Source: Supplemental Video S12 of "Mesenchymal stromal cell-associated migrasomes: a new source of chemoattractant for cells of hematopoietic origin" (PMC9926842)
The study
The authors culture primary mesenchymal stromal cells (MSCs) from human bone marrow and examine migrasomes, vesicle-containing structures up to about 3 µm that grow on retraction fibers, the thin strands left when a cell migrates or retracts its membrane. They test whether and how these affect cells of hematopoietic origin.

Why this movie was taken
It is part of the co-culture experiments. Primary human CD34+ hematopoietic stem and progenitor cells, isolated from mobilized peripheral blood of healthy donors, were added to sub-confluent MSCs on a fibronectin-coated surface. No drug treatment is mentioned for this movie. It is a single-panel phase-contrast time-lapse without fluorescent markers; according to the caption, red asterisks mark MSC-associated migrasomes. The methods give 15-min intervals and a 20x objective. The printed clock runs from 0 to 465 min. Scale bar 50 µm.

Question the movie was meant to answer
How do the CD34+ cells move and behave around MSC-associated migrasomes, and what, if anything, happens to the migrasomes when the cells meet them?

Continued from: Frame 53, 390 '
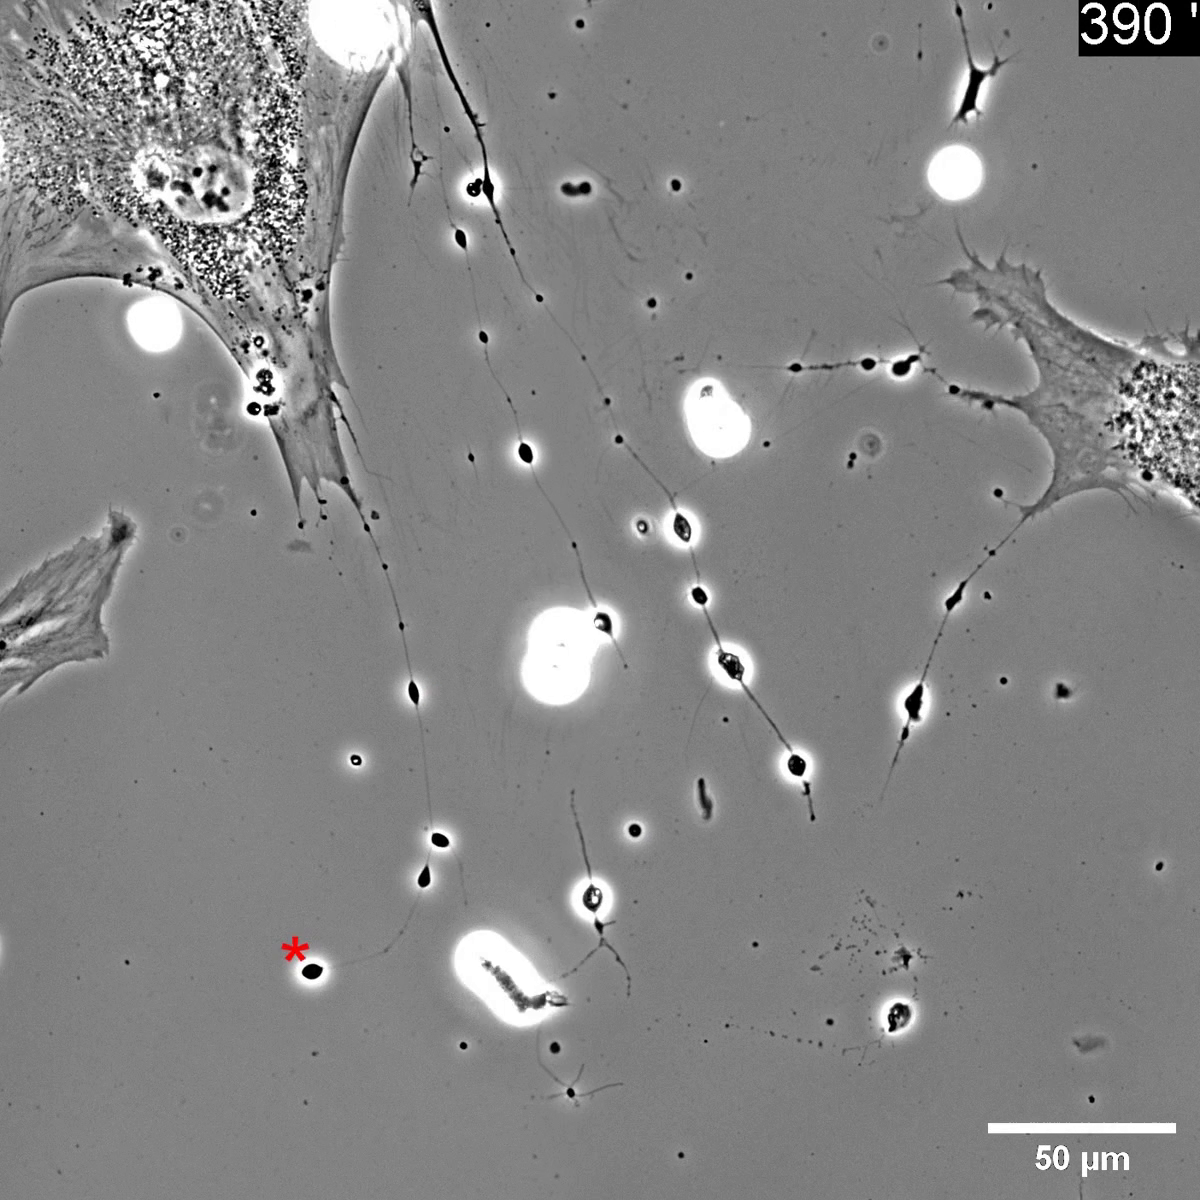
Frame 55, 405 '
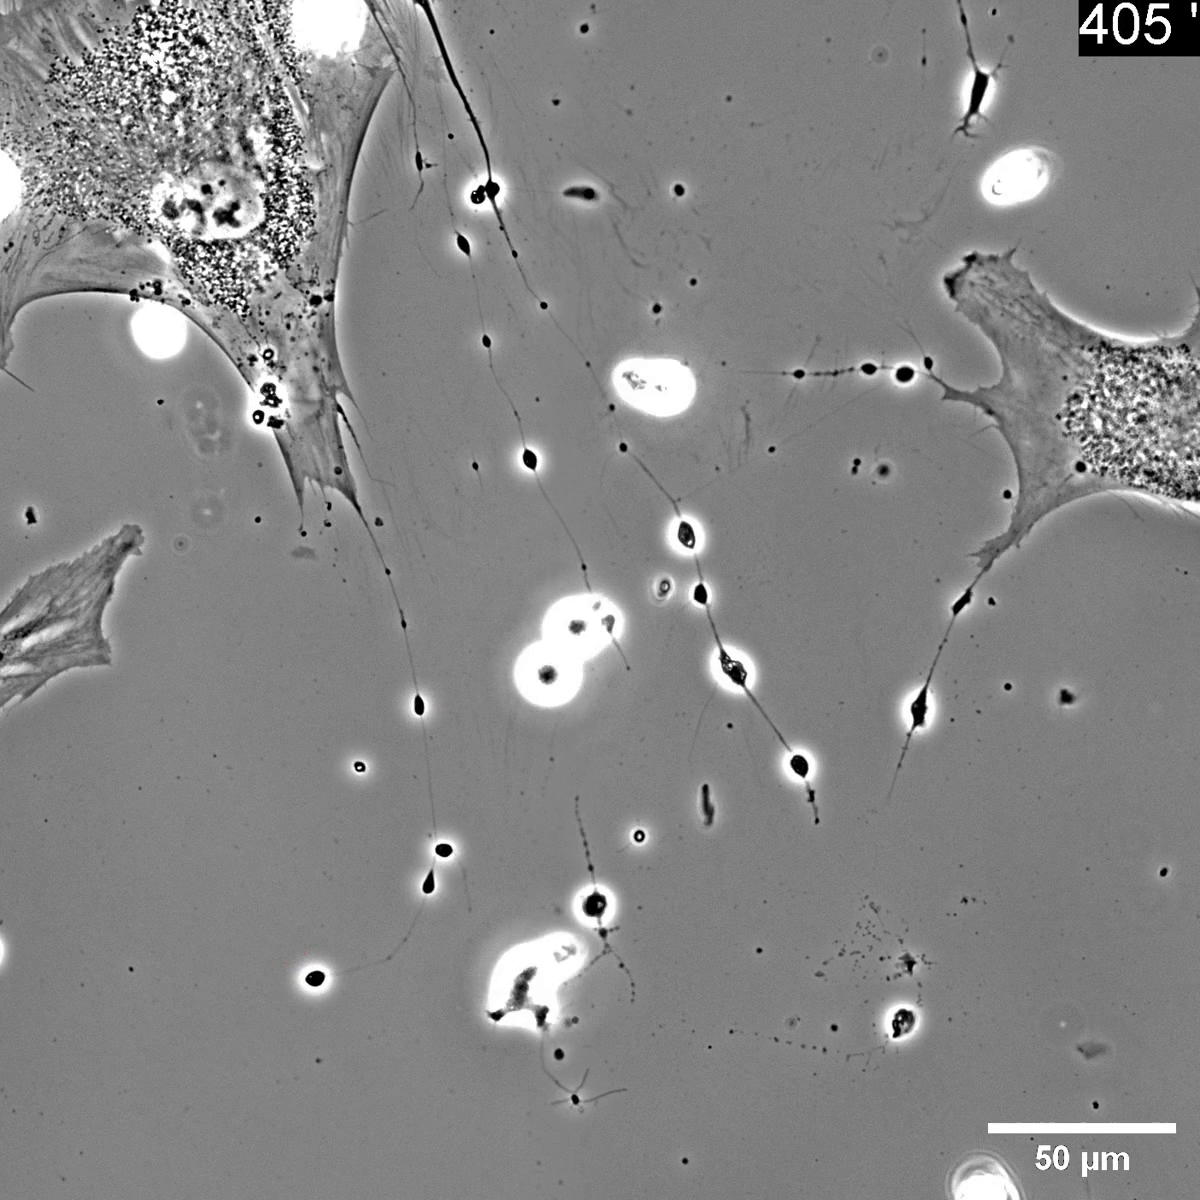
Two stromal remnants change abruptly in this interval. The isolated marked migrasome, uniformly dark until now, becomes a pale-centred ring with a short, faint thread, while the nearest progenitor is still clearly separate. Rounding up, swelling or loss of contents could cause this; migrasomes are known to rupture or leak [PMC9786993], but phase contrast cannot tell. The refractile fragment turns dark, and its smooth upper strand breaks into beads. A progenitor spreads angular feet at that fragment's stalk, but the darkening had begun before it arrived, so it is not clearly the cause.

The two-lobed progenitor at the neighbouring strand's tip has probably just divided. It is now two rounded, similar-sized cells pressed together, each with a dark central spot, as expected from daughters completing cytokinesis, although two cells already in contact remain possible. One overlies the terminal swelling, where a dark patch persists and the strand emerges on both sides, so this is overlap, not shown uptake.

The second MSC's margin extends nearly 20 µm down its lower fiber toward a spindle swelling, and its upper process takes up or covers basal beads, strengthening the reclaimed-track idea. Another progenitor crawls about 20 µm to the long strand without bending it. The terminal migrasome marked earlier stays tethered.

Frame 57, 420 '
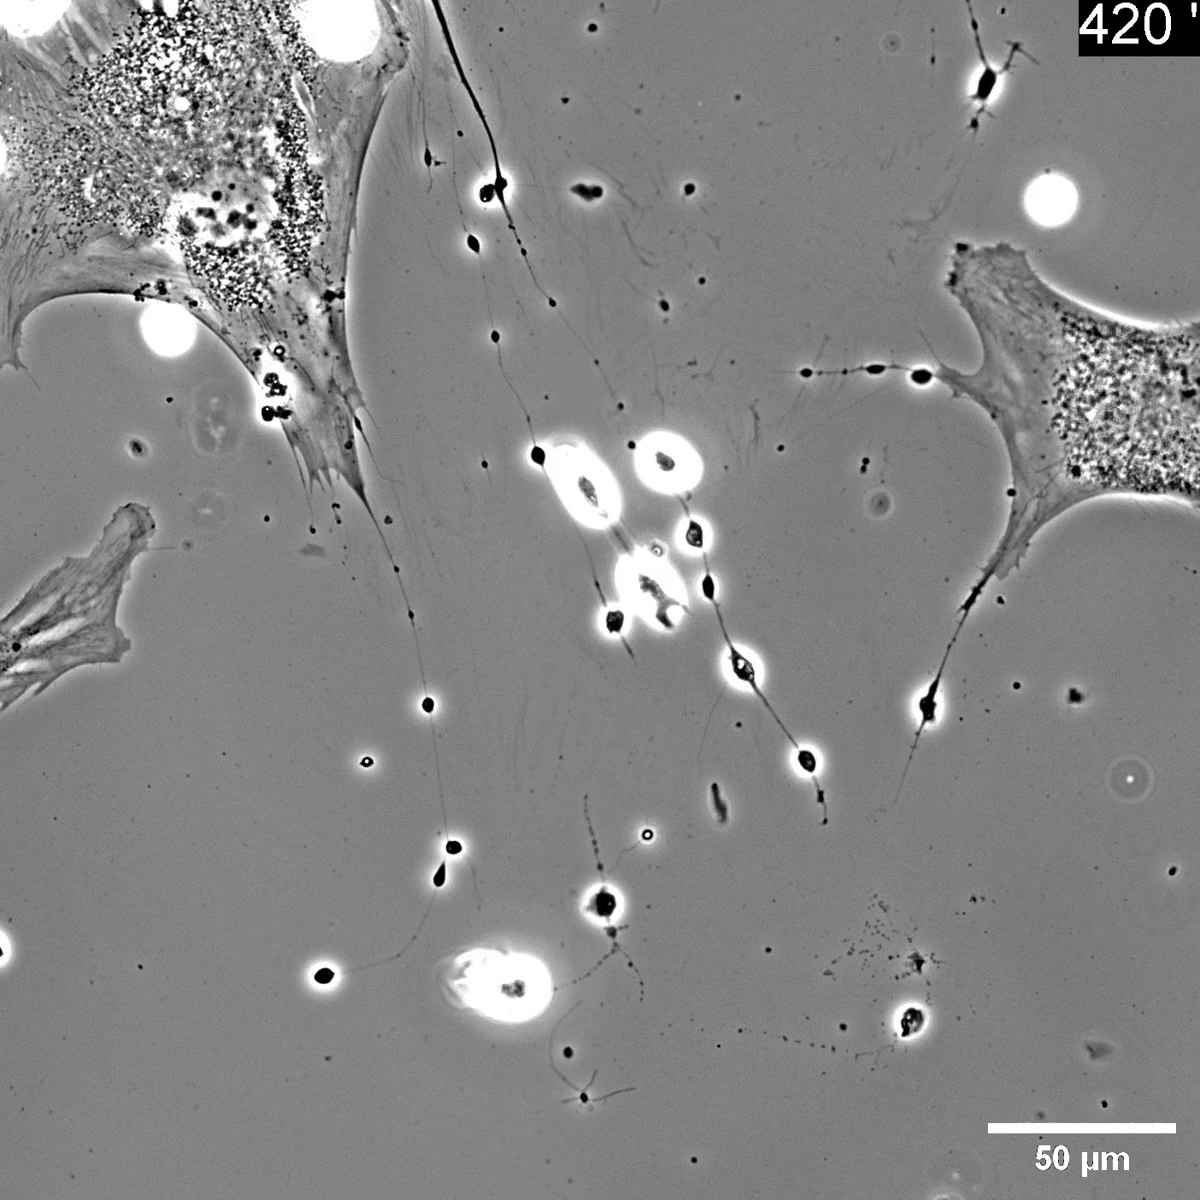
The two daughters are separating, which strengthens the reading of division. They lie about 32 µm apart, up from 15 µm, each elongated and facing away from the other, with a thin dark thread between them. That thread is probably the intercellular bridge, which crawling daughters stretch until abscission, although a tether between two cells that merely met is still possible. Their departure uncovers the neighbouring strand's terminal swelling, dark, textured and still tethered, so that overlap was not whole engulfment either. One daughter now abuts the swelling higher on the same strand.

The isolated marked migrasome stays pale-centred, and its thread reaches about 11 µm toward the refractile fragment with no progenitor touching it, so the body is remodelling on its own.

Another progenitor crawls about 21 µm down and rounds up over the long strand, just short of its first textured swelling, without bending the strand. The cell at the refractile fragment's stalk pulls in its angular feet and moves off about 12 µm, with veil-like ruffles at its presumed front; the fragment stays dark and its branches beaded.

The second MSC's upper process has absorbed or covered its basal bead, and the next swelling shifts slightly inward, while its lower lamella reaches the spindle swelling, consistent with continued reclaiming of its fibers.

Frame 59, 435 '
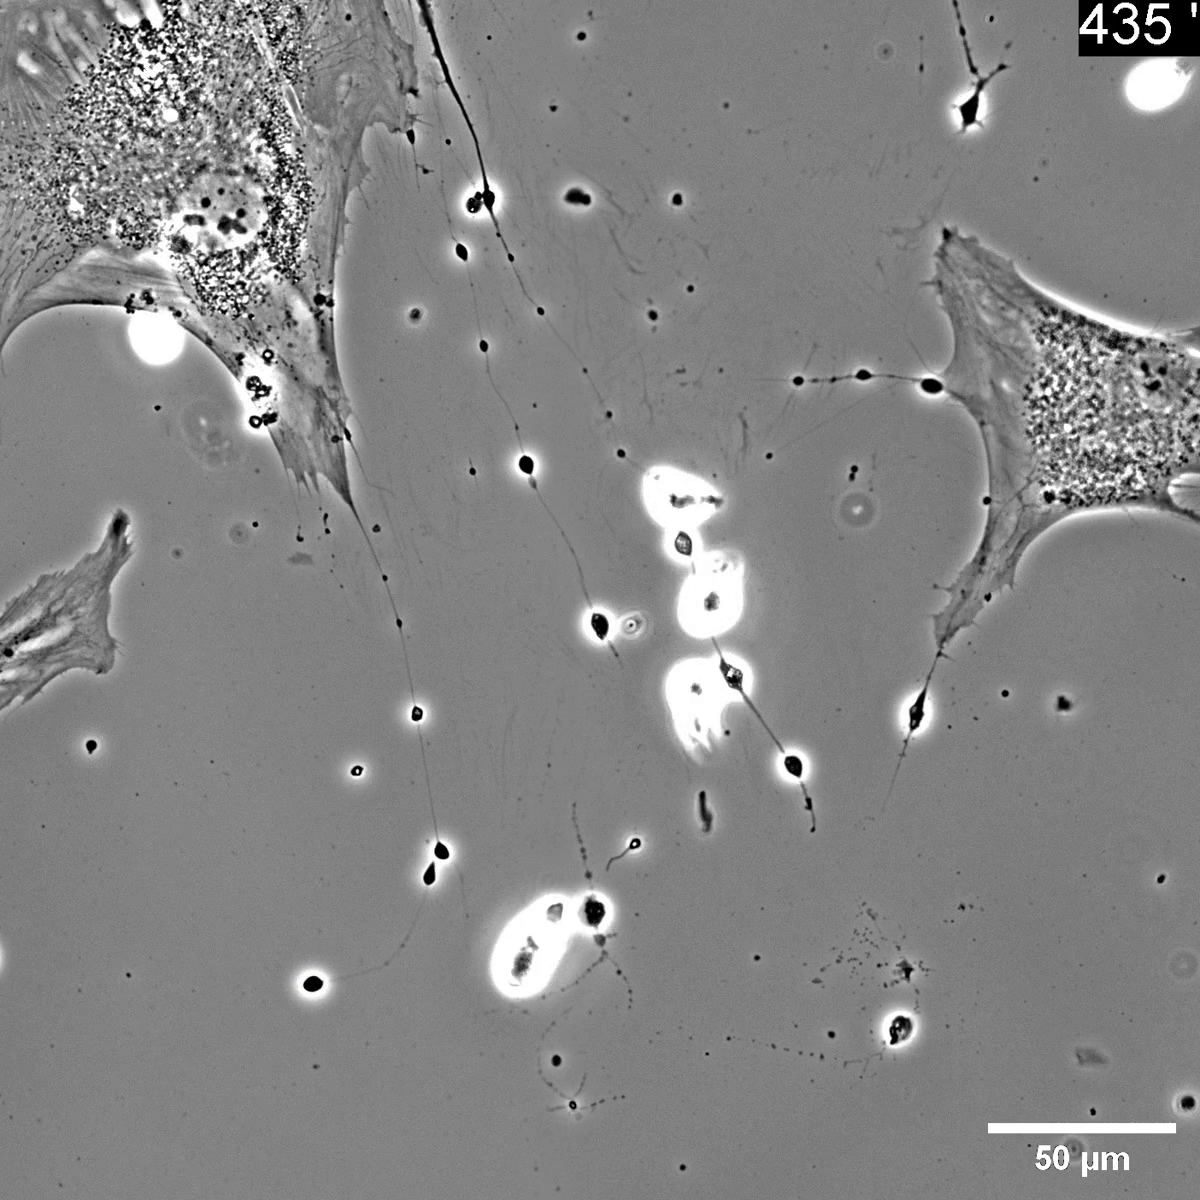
The three progenitors, including the two presumed daughters, now line up on the long strand. The daughters have left the neighbouring strand, uncovering its upper and terminal swellings, both still tethered. Their connecting thread is no longer visible, consistent with abscission or release of a tether, though 15-min sampling cannot tell which cell went where. The strand stays nearly straight. One cell hides its second swelling, another, with a fringed edge, abuts the textured swelling, and the swelling between the upper two cells persists: contact without visible removal.

The progenitor below crawls back about 16 µm to touch the refractile fragment, which stays put. The isolated marked migrasome remains pale-centred and untouched, and its thread becomes thicker, shorter and wavy, as a membrane tether would if it lost tension and drew back.

The second MSC's lower lamella advances about 19 µm along its fiber, and the basal swelling on its upper process moves about 6 µm inward, further supporting reclaiming. The larger MSC extends a new lamella toward its strands, drawing in or reaching a small swelling there. The isolated two-part fragment near the second MSC again loses its tail bead without visible progenitor contact.

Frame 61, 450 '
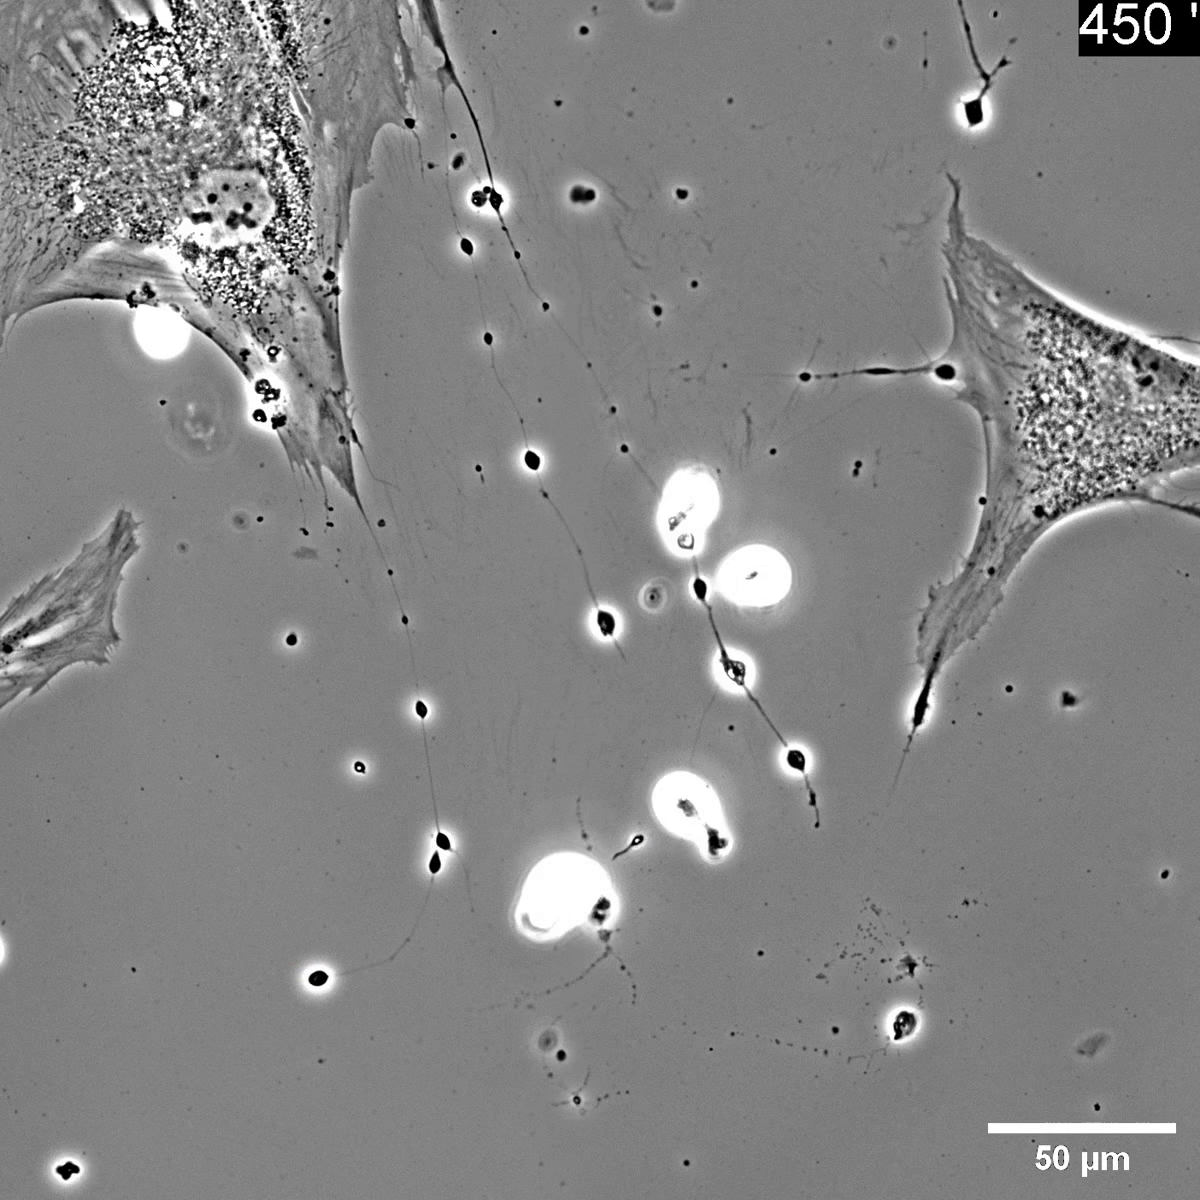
The lineup of progenitors on the long strand is breaking up, and the stromal swellings they touched remain. The middle cell rounds up about 12 µm to the side, uncovering a dark swelling still tethered between intact strand segments, so it was overlain, not engulfed whole. The upper cell shifts down over the next swelling, whose outline is still discernible at its lower end.

The lowest cell leaves the textured swelling and crawls roughly 28 µm along a faint, fine fiber that already hung from that swelling before the cell came. Its body reaches the site of a loose dark rod, which is no longer separately visible. The rod could be overlain, captured or taken up. The cell's new dark, angular lobe lies about 8 µm from the rod's former place, so it may be a uropod or protrusion instead.

Another progenitor rounds up partly over the refractile fragment, which remains visible. The isolated marked migrasome, still not visibly touched, elongates as its thread shortens and thickens, as if the thread were drawn into it. The second MSC's upper process stretches its middle swelling into a spindle, while its lower lamella meets the now elongated spindle swelling, supporting continued reclaiming.

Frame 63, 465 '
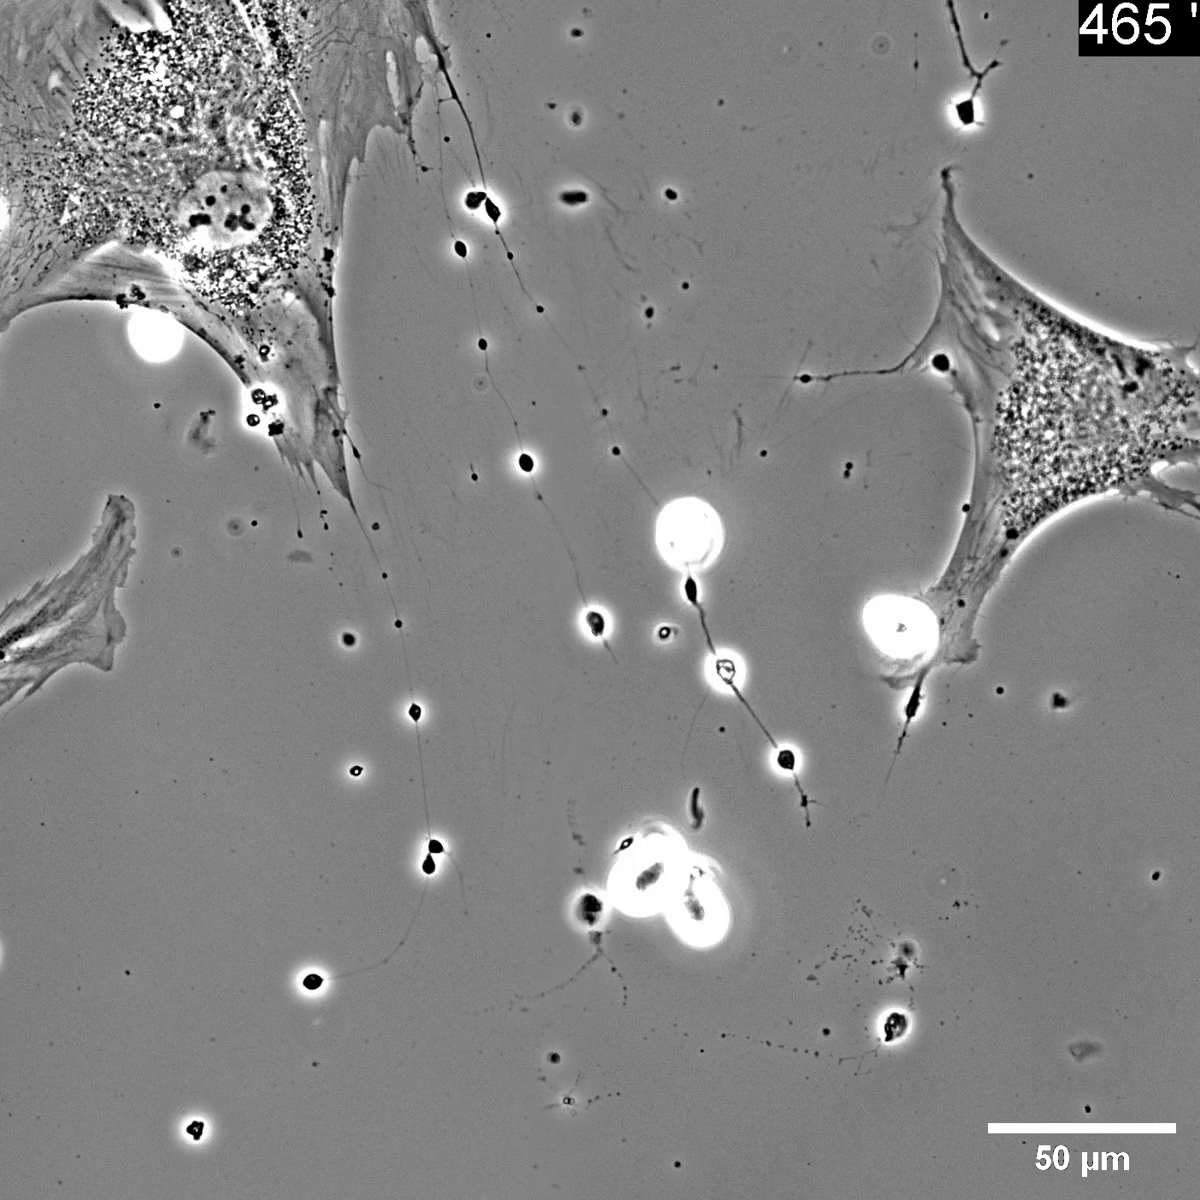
The progenitor that covered the loose rod has left it behind. It crawls roughly 20-26 µm to lie against the cell leaving the refractile fragment, and the rod reappears with its shape kept, within about 1 µm of its earlier place, so it was overlain rather than picked up.

The isolated marked migrasome now sits in the halo at one of these cells' edges. It is still visible, pale-centred and spindle-like with a short thread, so it is touched or nearly touched but not engulfed whole. The refractile fragment is uncovered too, dark and in place on its branched stalk, but its upper beaded strand is faint and broken into separate pieces, so this remnant is breaking down.

The middle progenitor of the lineup crosses about 43 µm (2.9 µm/min) to the second MSC's advancing lower lamella. On the long strand the swellings still in view remain tethered, while the uppermost is hidden by the rounded upper cell. That MSC spreads over its upper process, enclosing or covering the basal swelling, while the middle spindle disappears, probably reabsorbed. So the clearest membrane reclaiming here is by the stromal cell. Tethered migrasomes repeatedly survived progenitor contact, though uptake of small vesicles remains untestable.

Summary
Migrating or contracting MSCs leave anchored membrane as retraction fibers, whose swellings are probably migrasomes, some larger fragments. CD34+ progenitors explore these by reversible adhesion and amoeboid crawling, often near 3 µm/min. From 0 to 165 min the second MSC withdraws, while progenitors dock, let go and reach the isolated marked migrasome. They cross it and uncover it by 180 min. One cell then covers a swelling on the larger MSC's fiber (255 min) and exposes it (270-285 min), and a cell, probably a different one, later passes the series to its terminal migrasome (315-390 min). A probable progenitor division follows (390-420 min), and three cells line up on the long strand (435 min).

Meanwhile the swellings merge, slide and change shape, often without visible progenitor contact, consistent with membrane tension or residual actomyosin. Late on, the isolated migrasome turns pale-centred and the refractile fragment darkens as its strands bead (405 min). From about 360-390 min the second MSC, or possibly a neighbour, advances over its strands, and by 465 min a basal swelling lies within or beneath its lamella.

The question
The movie answers partly. Progenitors clearly crawl to migrasomes, rest on them, follow their fibers and leave, sometimes returning. The larger tethered migrasomes survive: 255-285 min shows a swelling covered and then exposed, 315-345 min shows two more encounters on that fiber, and 360-390 min shows the terminal one. The isolated migrasome keeps its size and place through the contacts of 165-225 min. At 465 min it is still visible at a progenitor's edge. At the first marked branch one small swelling does disappear by 225 min, after a progenitor covered it, but it had been sliding outward since 150 min and its neighbour enlarged as it vanished, so fusion is likelier than uptake. Whole engulfment is not shown. Attraction, signalling and uptake of small vesicles cannot be judged.

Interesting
1. MSCs may reclaim their own migrasomes. The second MSC's upper process loses its middle spindle and its basal bead ends up within the lamella's outline (390-465 min). Membrane recycling is probable, but simple covering is possible. Label the membrane and use confocal z-stacks, with an endocytosis or actin inhibitor.

2. Swellings travel along fibers and merge. Two on the larger MSC's fiber lie about 28 µm apart at 0 min, 24 µm at 165, 18 µm at 285, and about 5 µm at 465; on the marked branch one slides about 8 µm and probably fuses (135-225 min). In other cells, small puncta also move along retraction fibers and coalesce [PMC9950420]. The cause is not shown. Test with MSCs alone, blebbistatin, and a tetraspanin reporter, asking whether contents mix.

3. A migrasome changes state hours after its last clear contact. The isolated one goes from dark to pale-centred within 15 min (390-405 min), extends a thread to about 11 µm, then draws it in. Leakage is possible, and in the authors' recording of MSCs without added blood cells (Video S8) most dark swellings fade to pale remnants, so progenitors need not be the cause. A soluble content dye would test it.

4. A progenitor probably divided while touching a migrasome-bearing strand. Division is moderately certain; any migrasome effect is speculative. Use a histone reporter and compare division rates with and without migrasomes.

